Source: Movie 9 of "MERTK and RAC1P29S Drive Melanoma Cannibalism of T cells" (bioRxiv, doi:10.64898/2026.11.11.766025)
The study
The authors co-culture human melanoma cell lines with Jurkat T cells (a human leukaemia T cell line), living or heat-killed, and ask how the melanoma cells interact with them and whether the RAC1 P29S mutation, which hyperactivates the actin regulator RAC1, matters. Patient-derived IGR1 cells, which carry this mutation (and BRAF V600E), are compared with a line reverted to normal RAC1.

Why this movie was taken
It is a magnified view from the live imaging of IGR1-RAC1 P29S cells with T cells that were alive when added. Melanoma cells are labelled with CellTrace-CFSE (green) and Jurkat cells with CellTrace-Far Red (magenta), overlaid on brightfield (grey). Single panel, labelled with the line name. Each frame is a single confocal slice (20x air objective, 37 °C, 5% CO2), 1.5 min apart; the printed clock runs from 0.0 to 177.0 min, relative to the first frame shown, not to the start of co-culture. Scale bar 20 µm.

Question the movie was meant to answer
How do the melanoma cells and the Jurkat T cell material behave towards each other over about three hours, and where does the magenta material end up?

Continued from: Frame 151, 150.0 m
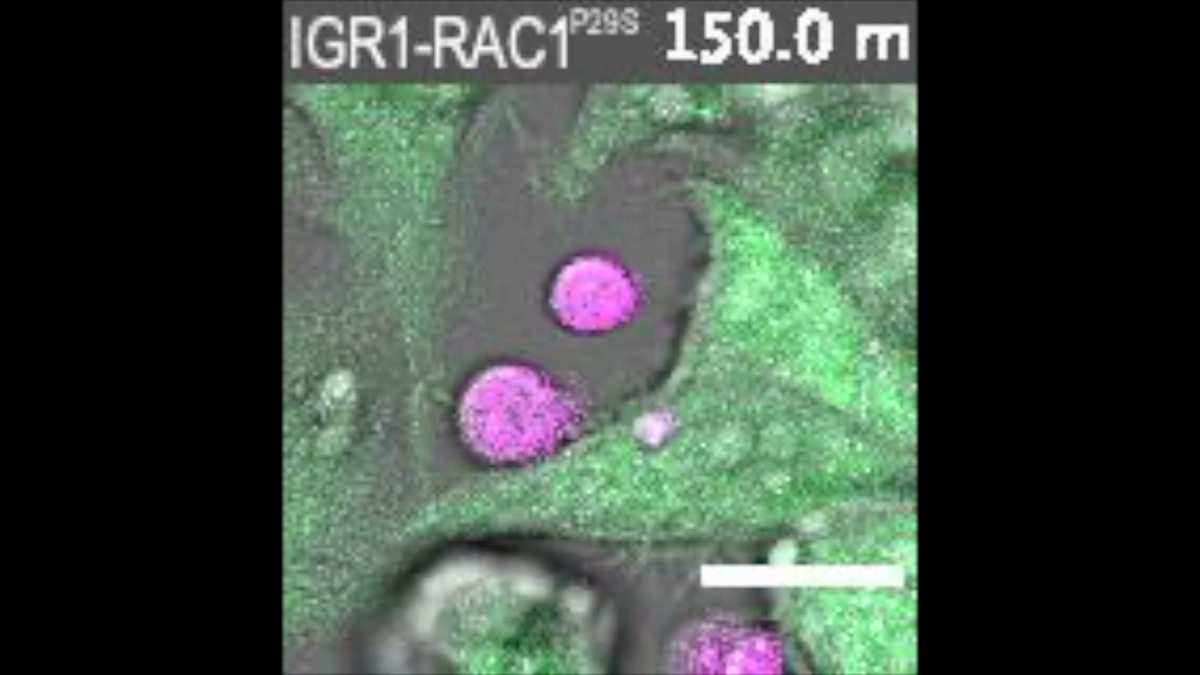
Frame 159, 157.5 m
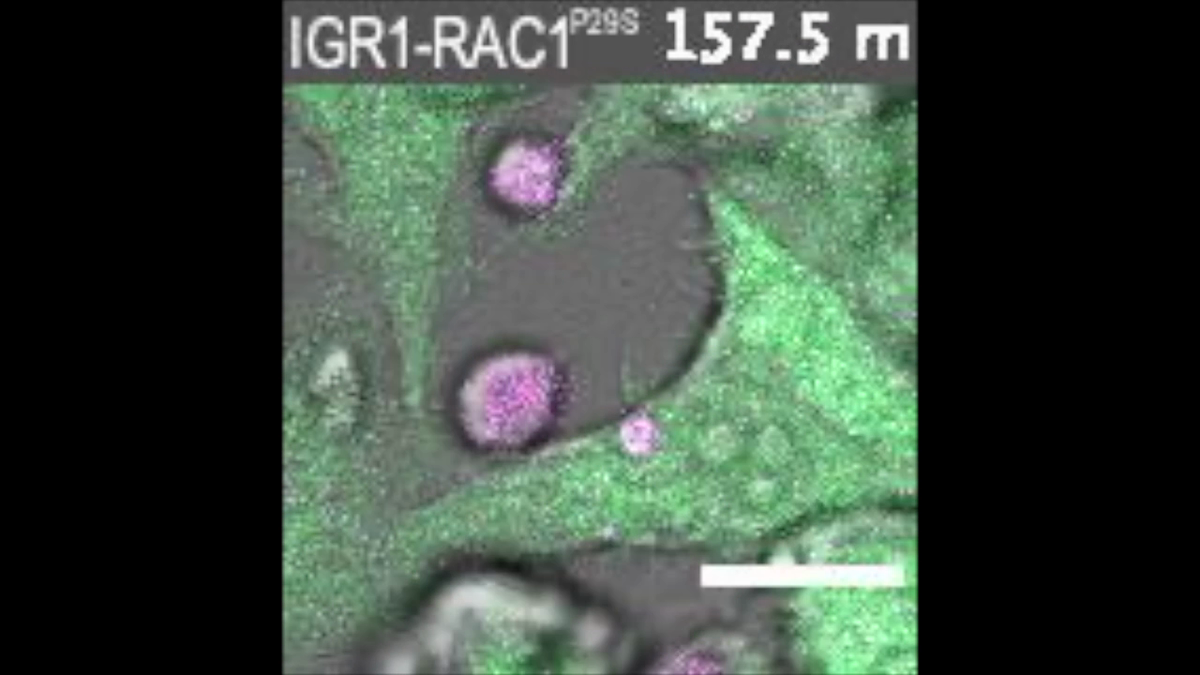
The outer T cell body comes into contact with the melanoma process across the gap, whose membrane now partly borders it, but uptake is not shown. The body first grows a small bud facing the process by 153 min and is notched into two lobes by 154.5 min, as expected of cortical blebbing, possibly with tumbling. It then jumps about 12 µm to the process between 154.5 and 156 min. That is too fast for likely phagocytic pulling and better fits a loose body drifting or swinging on a tether. At 156 min a ruffled fold lies beside it, and by 157.5 min a thin, weakly CFSE-labelled sheet flanks it. Ruffles preceded the contact, so this may be an early cup or chance adhesion.

The main body stays outside; its weaker Far Red and dark rim suggest rising out of focus.

The large melanoma cell's first piece keeps its Far Red but returns to the very margin, beside a new fine spike. This again favours an open pocket over a deeply internalised vacuole.

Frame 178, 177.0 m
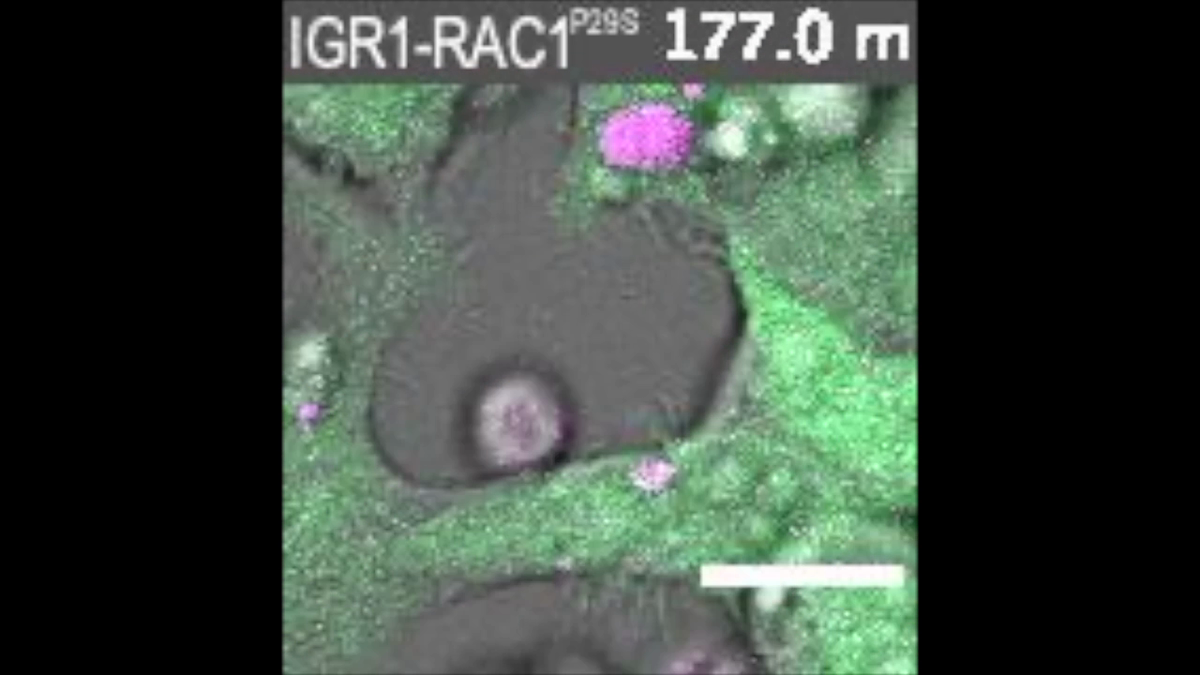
The melanoma cell across the gap engulfs the outer T cell body, the clearest uptake so far. At 160.5 min a curved CFSE-labelled collar hugs one side of the body, and by 165 min a ruffled sheet flanks it. The body is refractile with little Far Red because it sits out of focus. At 168–169.5 min it is drawn out into a dumbbell, one end on the melanoma cell, a narrow neck at its edge and a blurred bulb over the gap. At 171 min a strongly Far Red front lies inside the cell's outline with a refractile tail outside, and by 172.5 min the tail has gone. By 174–177 min it is a compact oval about 9 by 6 µm, bordered by CFSE-labelled cytoplasm on every side in this slice. Its length and Far Red match the outer body when that was last in focus, so this is probably the same body. Entry takes about 5 min. RAC1-driven actin protrusion closing over a deformable body, squeezed at the cup's rim and then relaxing in a vacuole, would explain the sequence; a deep pocket open above or below is not excluded. A smaller Far Red piece was already on or in this cell from 165 min.

Uptake is not universal: the main body stays outside, partly out of focus. The first fragment retreats about 4 µm with the large melanoma cell's margin, behind a thin CFSE-labelled strip and still labelled. The second melanoma cell withdraws its extension, widening the gap, and carries a persistent Far Red particle.

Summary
The melanoma cells alternate actin-driven protrusion, probably supported by RAC1, with contraction that leaves smooth margins. Loose T cell bodies that bleb and change shape lie against these moving edges; most contacts fail, but some material is taken in. At 0 min all clearly identifiable T cell material is outside. At 10.5–13.5 min the large melanoma cell folds a thin veil beside a lobe and acquires a fragment, which rounds to about 5 µm and stays in or at its margin to 177 min, possibly in a pocket rather than a sealed vacuole. A second melanoma cell carries a smaller particle from about 61.5 min. The main T cell body stretches, tapers and wedges into the large cell's edge (67.5, 82.5, 103.5, 148.5 min) but always slips free, and is still outside at 177 min. The outer body touches several cells, reaches a ruffling process across the gap at 156 min, is drawn through a narrow neck at 168–171 min, and lies inside that cell's outline as a 9 by 6 µm oval from 172.5 min, ringed by CFSE-labelled cytoplasm at 174–177 min.

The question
The movie answers this largely. The melanoma cells touch, hold and release T cell material, and some Far Red material ends up within their outlines: the first fragment (18 and 177 min), the second cell's particle (67.5 and 177 min) and the outer body (172.5–177 min). The main body remains outside (34.5, 126 and 177 min). The T cell material shows no visible killing of the melanoma cells. Engulfment is the best reading of the late event: the neck, tail and rounding follow one another, and size and label match the outer body when in focus. One slice still cannot prove that any piece is sealed inside. This movie alone cannot show that RAC1 P29S causes the behaviour. In the paper's wide-field movies with living T cells, nine sampled times showed CFSE-ringed Far Red bodies rising from none to six or seven of about 25–31 in the P29S field and none of 25–43 in the reverted field, which fits a role for the mutation but is one field each.

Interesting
1. The large melanoma cell retains a small fragment while repeatedly losing the main body, yet its neighbour swallows a 9 µm body. Strict size exclusion is therefore unlikely; stiffness, motility of the target or unequal "eat-me" signals could decide. The main body's reversible stretching, to 16 µm at 82.5 min, suggests an active cortex. Confidence is moderate for the difference and low for its cause. Test with annexin V, a viability dye and beads of graded size.

2. The first fragment stays in place for about 160 min, but its Far Red is strong to about 72 min, almost absent from about 97 to 133 min and back by 150 min. Focus is the likeliest cause, and label alone cannot tell an open pocket from a slowly maturing phagosome. Confidence is moderate for retention and low for state. Test with z-stacks, a membrane-impermeant surface label, pHrodo and LAMP1.

3. Ruffling in the melanoma process precedes contact with the body it engulfs. Overactive edges might catch material by chance rather than in response to it. Confidence is low, from one event. Test with actin and membrane reporters, comparing ruffling before contact and capture per contact in P29S and reverted cells, with and without Arp2/3 inhibition.

